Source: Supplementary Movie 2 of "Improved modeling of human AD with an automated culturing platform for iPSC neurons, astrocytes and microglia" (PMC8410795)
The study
The authors build a culture model of Alzheimer's disease from human iPSC-derived neurons, primary astrocytes and iPSC-derived microglia, add synthetic amyloid-beta 42 (Aβ42) preparations, and study how cells handle the peptide and what it does to them.

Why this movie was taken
It is the comparison cell type for a similar movie of iPSC microglia. The cells are human CD14-derived macrophages, seen in phase/brightfield (grey), treated with 5 µM Aβ42, 5% of it labelled with HiLyte-555 (red). Red reports labelled Aβ42 wherever it is; the dye does not by itself tell inside from outside a cell. No cell marker or pH-sensitive dye is described for this movie. Single panel, Incucyte live imaging, one image every 30 min for about 7 days; the printed clock runs from 0d 0h 0m to 7d 3h 30m. The caption says 10X objective, the methods 20X; no scale bar. Macrophage polarisation (M1 or M2) is not stated.

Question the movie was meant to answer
How do macrophages move and change over a week with Aβ42, and where and when does the red signal appear relative to the cells?

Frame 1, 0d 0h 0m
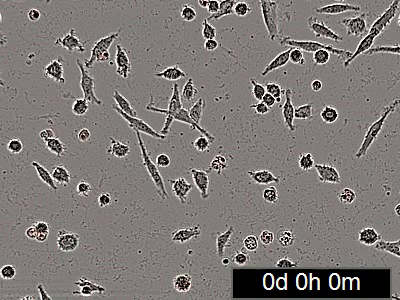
These human macrophages, matured in culture from CD14 blood monocytes, are attached and spread at low density, and they have barely begun to collect the Aβ42 just added. Macrophages crawl on actin-driven protrusions and sample their surroundings by macropinocytosis and phagocytosis. In other work they bind Aβ through scavenger and pattern-recognition receptors, then carry it to lysosomes, where fibrillar peptide is degraded slowly. The week-long recording tests whether these cells gather the peptide, how fast, and what that does to their movement and shape. Only one peptide in twenty carries HiLyte-555, so dispersed peptide should be faint and concentrated peptide should stand out, whether inside a cell or stuck to its surface.

The population is mixed. Some cells are stretched into bipolar spindles, others are compact with short spiky or ruffled edges, and several touch in small clusters. Shape alone does not establish M1 or M2 polarisation. Most cells lack detectable HiLyte signal, but a few small, rounded, coarsely granular ones already show a trace. These may be dying cells that bind peptide or autofluoresce, or early collectors. The fine specks between cells carry no clear label, so they could be debris or peptide aggregates too dim to detect.

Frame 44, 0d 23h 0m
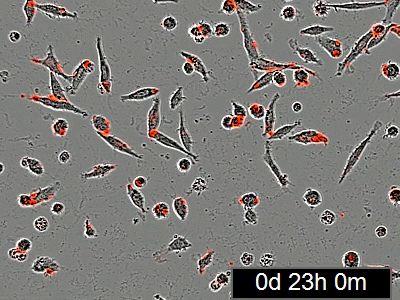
The macrophages are concentrating Aβ42 into compact deposits, and they do so mostly after a lag. Signal is scarce through 3h 30m. By 5h 30m, after a two-hour gap in the recording, it is faint within many cells, but the haze between cells rises across the same gap, so handling or imaging may sharpen this onset. Bright clumps gather mainly between 10h and 12h 30m, when the brightly labelled area triples, and it doubles again by 23h. Loading is uneven: some spindles and round cells remain almost unlabelled. The lag may reflect peptide aggregating or settling before capture, or slow build-up to detectable levels.

Several patches sit at spindle tips or where neighbours touch, and one elongated cell's central signal shifts to its end and stays there. This could be crowded endolysosomes or aggregates swept along the surface by actin; the dye cannot separate them. Most cells extend, turn or shuffle locally while remaining attached, so loading has not visibly stopped movement.

Several granular round cells label early, then lose most of their signal as the haze clears after 12h 30m, while the bright clumps elsewhere persist. That fits reversible binding of dispersed peptide by dying cells rather than lasting collection, although dim signal is not strictly comparable across the change in haze.

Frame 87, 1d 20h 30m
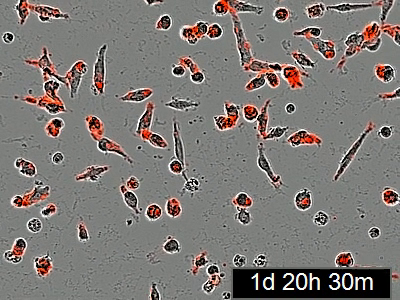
The macrophages keep accumulating Aβ42, and the deposits spread from local patches across much of many cell bodies. Total cell-associated signal roughly doubles in this interval, mainly because labelled area expands. Round cells that were nearly unlabelled at 23h now carry clear signal, and the long isolated spindle gains label along its length and at one tip. This gain fits continued capture outpacing degradation, with endolysosomes probably filling, though peptide coating the surface would look similar. In the upper cluster, a spiky labelled patch grows beyond the outline of a round cell and merges with it into an angular mass by about 1d 12h, so some of this signal could be a thin cell extension or aggregate outside the cell.

Several cells also shorten. One spindle in a touching pair retracts its long tail by 1d 2h 30m and stays compact and labelled, and others round up later. Heavy loading could weaken adhesion or protrusion, but a spread cell with little label rounds too, so load alone does not explain it. Motility persists: a sparsely labelled spindle reaches a loaded cluster at 1d 17h, then withdraws by 1d 20h 30m with no obvious gain in signal. Some coarsely granular round cells remain unlabelled and nearly stationary, probably because they are inactive or dying.

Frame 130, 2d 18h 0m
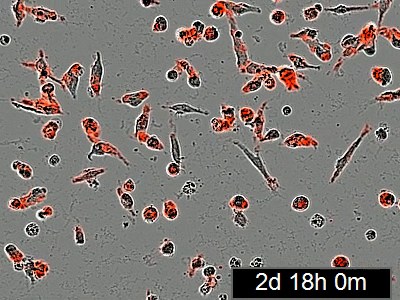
The macrophages have moved from rapid loading towards holding what they collected. Cell-associated signal rises only about a tenth over this interval, after doubling in the last. Capture may now nearly balance degradation, or available peptide may be running low; a slowing total cannot separate these.

Heavy load does not prevent protrusion. At the lower edge of the culture, a strongly labelled cell ruffles, then reaches a loaded neighbour by 2d 3h and holds it. At the left, a long, unlabelled process leaves a loaded group from about 2d 13h and is fully extended by 2d 15h 30m, though it could belong to a little-labelled member. Sparsely labelled cells remodel too: below a loaded cell, one spindle sends out a new branch from about 2d 1h and lengthens along it by 2d 11h, while its labelled opposite tip stays anchored. A shortened, nearly unlabelled cell also re-extends into a spindle.

One cell probably dies by lysis. A dark cell capping a loaded round neighbour gives way to a pale, ring-like vesicle between 2d 12h 30m and 2d 13h, as if its contents leaked out.

Another spindle shortens and leaves a faint labelled trail where its tail had been, so some Aβ42 was on retraction fibres or the substrate rather than internalised.

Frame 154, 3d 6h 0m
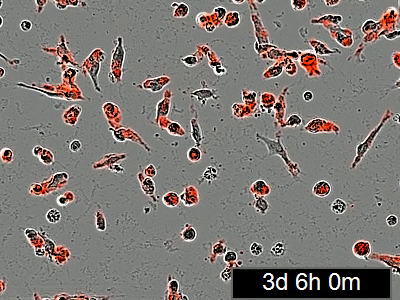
The macrophages mostly hold their Aβ42 load: the heavily labelled cells and clusters keep similar signal and the same neighbours, with no clear net clearance over these 12 hours. The whole field shifts, so cells appearing at the edges are not evidence of migration.

Remodelling centres on little-labelled cells and processes. The spindle that branched earlier flattens its upper end into a broad, thin lamella by 3d 0h and still holds it at 3d 6h, probably through branched-actin growth and new adhesions. Its label stays at the opposite, anchored tip, which fits endolysosomes excluded from a thin lamella, or aggregate stuck at the rear. The long process from the left-hand loaded group also lengthens.

A compact, unlabelled cell comes into view against the edge of the upper loaded group by 2d 21h, probably having lain beside it. It stays round until about 3d 3h, then sends a short process downward by 3d 4h 30m and largely withdraws it by 3d 6h, so a cell can lie beside loaded neighbours without obvious signal.

A second nearly unlabelled spindle keeps its bipolar form until about 3d 2h, then shortens into a compact, spiky cell by 3d 6h. It gains no obvious signal, so this retraction cannot be blamed on visible Aβ42 loading.

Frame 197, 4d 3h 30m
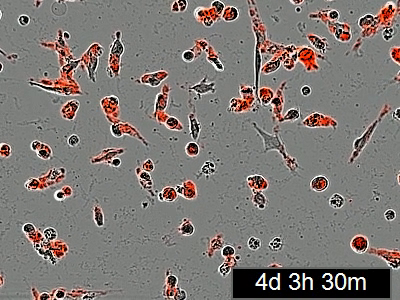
The macrophages still hold their Aβ42, while a little-labelled cell rapidly bridges two loaded neighbourhoods. The unlabelled cell beside the elongated group at the upper edge extends a long process downward from about 3d 8h and reaches the loaded cluster below by 3d 9h, still touching it at 4d 3h 30m. This quick extension followed by stable contact probably reflects protrusive actin growth, then adhesion. No transfer of peptide along the bridge is evident. Because the bridging cell carries little label, its speed says nothing about whether a heavy load restrains movement.

A second dark bridge joins two loaded cells at the left by 3d 8h and persists. The long tail beside it stays extended until 4d 0h, then shortens by 4d 1h 30m, suggesting its tip lost adhesion.

At the upper margin, a pale sphere balloons by 4d 1h 30m, enlarges and then fades by 4d 3h 30m. This is probably a lysing cell, although its parent lies mostly out of view. In other macrophages, balloon-like protrusions accompany membrane rupture in pyroptosis (PMC6294780), but shape alone cannot identify the pathway.

The lamella-bearing cell and the compact spiky cell stay in place, and the spiky cell remains nearly unlabelled.

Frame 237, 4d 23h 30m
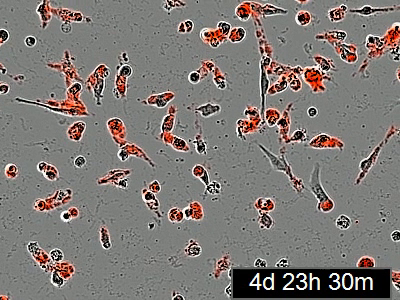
Loaded macrophages can still build large protrusions, so a heavy Aβ42 load does not by itself hold them still. The isolated, strongly labelled round cell to the right of the lamella-bearing cell stays round through 4d 20h, then by 4d 23h has a long, broad, nearly unlabelled lamella. Its deposit remains in the rounded rear, consistent with a cargo-filled cell body behind an actin-rich lamella that excludes large endolysosomes, although surface aggregate is possible.

Another loaded round cell pushes out a dark process by 4d 7h, touches a granular, unlabelled round cell by 4d 13h 30m and stays in contact. This could be sampling of a dying neighbour, but no engulfment or peptide transfer is evident.

Protrusion is also reversible: the tail at the left re-extends by 4d 10h, shortens, then lengthens again by 4d 23h 30m. A sparsely labelled spindle shortens into a spiky cell beneath a faint labelled trail. Overall Aβ42 signal shows no clear net clearance.

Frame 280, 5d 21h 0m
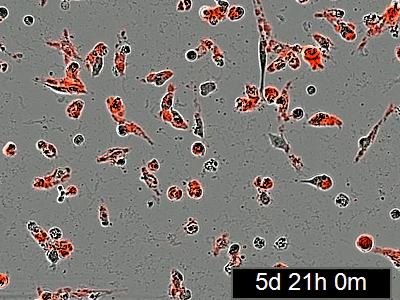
The macrophages keep their Aβ42 load while rebuilding their shape within hours. The loaded cell with the broad lamella draws it back toward the upper left by 5d 3h and touches the labelled tip of the branched spindle at about 5d 4h. It swings leftward by 5d 7h 30m, rounds up completely by 5d 14h, protrudes again by 5d 17h 30m and tapers to a thin process by 5d 21h. Throughout, its deposit stays in place to within about a tenth of the cell's diameter. The cell body therefore remains anchored while protrusions form and collapse beside it, and the label seems to fill the cell when only that body is left. Endolysosomes packed in a stationary body, capped surface aggregate and aggregate fixed beneath the cell would all look like this.

The loaded cell touching the granular round neighbour holds contact until 5d 17h 30m, then withdraws by 5d 19h. The neighbour remains, so this contact ended without engulfment.

The branched spindle's lamella shortens from about 5d 14h while its labelled tip stays anchored, and the left-hand tail also retracts. The spiky cell re-elongates below its labelled trail. The dark bridge persists, and overall signal shows no clear clearance.

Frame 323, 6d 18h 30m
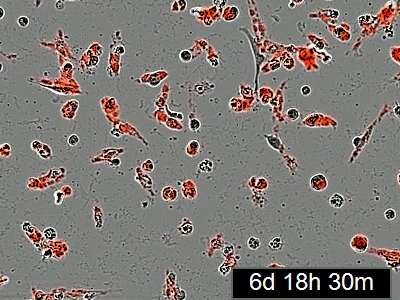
The macrophages still hold their Aβ42, but this interval shows more retraction and abrupt, probably lytic, cell death. A granular cell beneath a loaded pair breaks between 5d 22h and 5d 22h 30m into faintly labelled specks beside a short-lived pale vesicle. A nearly unlabelled compact cell stays intact through 6d 7h, then by 6d 7h 30m is a shrunken, granular remnant with a ragged fringe. Such sudden collapse suggests membrane rupture, though no death dye confirms it. Neither remnant clearly gains label, and both stay uncleared beside living neighbours. Since both carried little signal, heavy loading is not needed for death; prolonged culture or unlabelled peptide could contribute.

The loaded cell keeps cycling, protruding upward at 6d 0h 30m and to the lower left by 6d 3h 30m, with its deposit in the same place. It rounds up by 6d 4h and then stays round. The spindle below the labelled trail also rounds up, and the branched spindle's lamella narrows while its labelled tip stays anchored.

The bridging cell frees its upper end from the loaded group by 6d 4h 30m, curves away and spreads that end into a thin fan by 6d 15h, its lower end still touching the cluster. It gains no obvious peptide after days of contact.

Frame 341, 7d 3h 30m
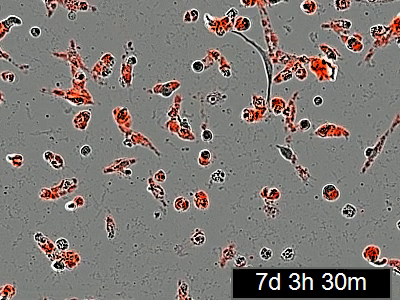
The macrophages end the week still holding their Aβ42: cell-associated signal has stayed within a few percent since day 3, with no clear net clearance. Some remain capable of rapid movement. The little-labelled bridging cell keeps its lower end on the loaded cluster while its freed upper end searches. It reaches a different loaded group to the upper left by 7d 0h 30m and is still touching it at 7d 3h 30m. This probably reflects renewed actin protrusion and adhesion, so its earlier detachment was re-targeting rather than decline. It still gains no obvious signal.

Beside the angular, heavily labelled mass in the upper cluster, a thick, unlabelled lobe lies to the right at 6d 18h 30m, stands above by 6d 21h and rests along the right flank again from about 7d 2h. It probably belongs to a neighbour exploring the mass, which keeps its own spiky outline and could be a loaded cell, aggregate or both. In a loaded group left of the ragged remnant, a dark side process pulls back by 6d 20h.

The formerly cycling loaded cell stays round, and the probable dead remnants remain uncleared. Retention is therefore the lasting outcome here, but whether the peptide is lysosomal or surface-bound remains unresolved.

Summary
Human macrophages capture Aβ42, concentrate it and then keep it. In other work, macrophages take up Aβ with the help of scavenger receptors (PMC7378440), and microglia deliver it to lysosomes (PMC4887328) but degrade it inefficiently (PMC5515861). Here the cells start almost unlabelled. Signal is faint in many cells by 5h 30m, gathers into bright clumps mainly between 10h and 12h 30m, doubles between 23h and 1d 20h 30m, and rises only about a tenth more by 2d 18h. From about day 3 it stays within a few percent, with no clear net clearance by 7d 3h 30m, either because capture balances degradation or because both are slow.

Many loaded cells and clusters stay in place with the same neighbours, while motility persists as local remodelling. Loaded cells can protrude: one reaches a neighbour by 2d 3h, and another extends, swings and retracts protrusions between about 4d 22h and 6d 4h. A sparsely labelled spindle holds a lamella from 3d 0h, and a little-labelled cell bridges two loaded groups by 3d 9h, then re-targets by 7d 0h 30m. Cells probably lyse at 2d 13h, 4d 1h 30m, 5d 22h 30m and 6d 7h 30m.

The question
The movie answers this partly. It shows when signal appears: absent from most cells at 0d 0h 0m, faint by 5h 30m, clumped by 12h 30m, widespread by 1d 20h 30m and retained to 7d 3h 30m. The exact onset is uncertain, because the recording skips from 3h 30m to 5h 30m and the background haze changes across that gap. Signal is overwhelmingly cell-associated, uneven between cells, and often at spindle tips, contacts or cell bodies rather than thin lamellae. Movement is mainly local extension, retraction and rounding.

The microglia in the companion movie behave differently. They crowd into clusters whose centres fill with dense, plaque-like label, and at 1d 20h 30m the three largest deposits there hold about three-quarters of the labelled area, against about a fifth here. The macrophages build no comparable shared mass. One spiky deposit that grew beyond a round cell's outline, and faint trails left behind by retracting tails, mean that some signal may still be outside cells. The movie cannot separate lysosomal from surface-bound peptide, nor show that Aβ42 causes rounding or death, because no untreated control is shown here and sparsely labelled cells also round and die. Polarisation remains unknown.

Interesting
First, one loaded cell repeatedly extends and collapses protrusions while its deposit stays in place to within about a tenth of the cell's diameter. The load may sit in an anchored cell body, or be stuck on or under it. In another cell the deposit did shift, from centre to end, during the first day, so deposits are not always fixed. The observation is firm, but the location is unknown. LysoTracker, pH-sensitive Aβ and surface quenching would test this.

Second, the bridging cell touches loaded clusters for days without obvious gain, while other cells load heavily. This could mean low uptake capacity, or that peptide is not readily passed by contact. The observation is firm, but the cause is a guess. Sorting high- and low-signal cells for receptor profiling, then co-culturing loaded cells with differently marked unloaded ones, would help.

Third, the probable deaths are abrupt, with collapse or a pale vesicle appearing between successive images, which suggests lysis, and the two day-5 to day-6 remnants remain beside living macrophages. The three dying cells clearly in view carried little label. Efferocytosis may be impaired, or neighbours may not reach or recognise the remnants. I have low confidence from so few cells. A membrane-permeability dye with gasdermin or caspase inhibitors, and labelled apoptotic cells added with and without Aβ42, would test this.

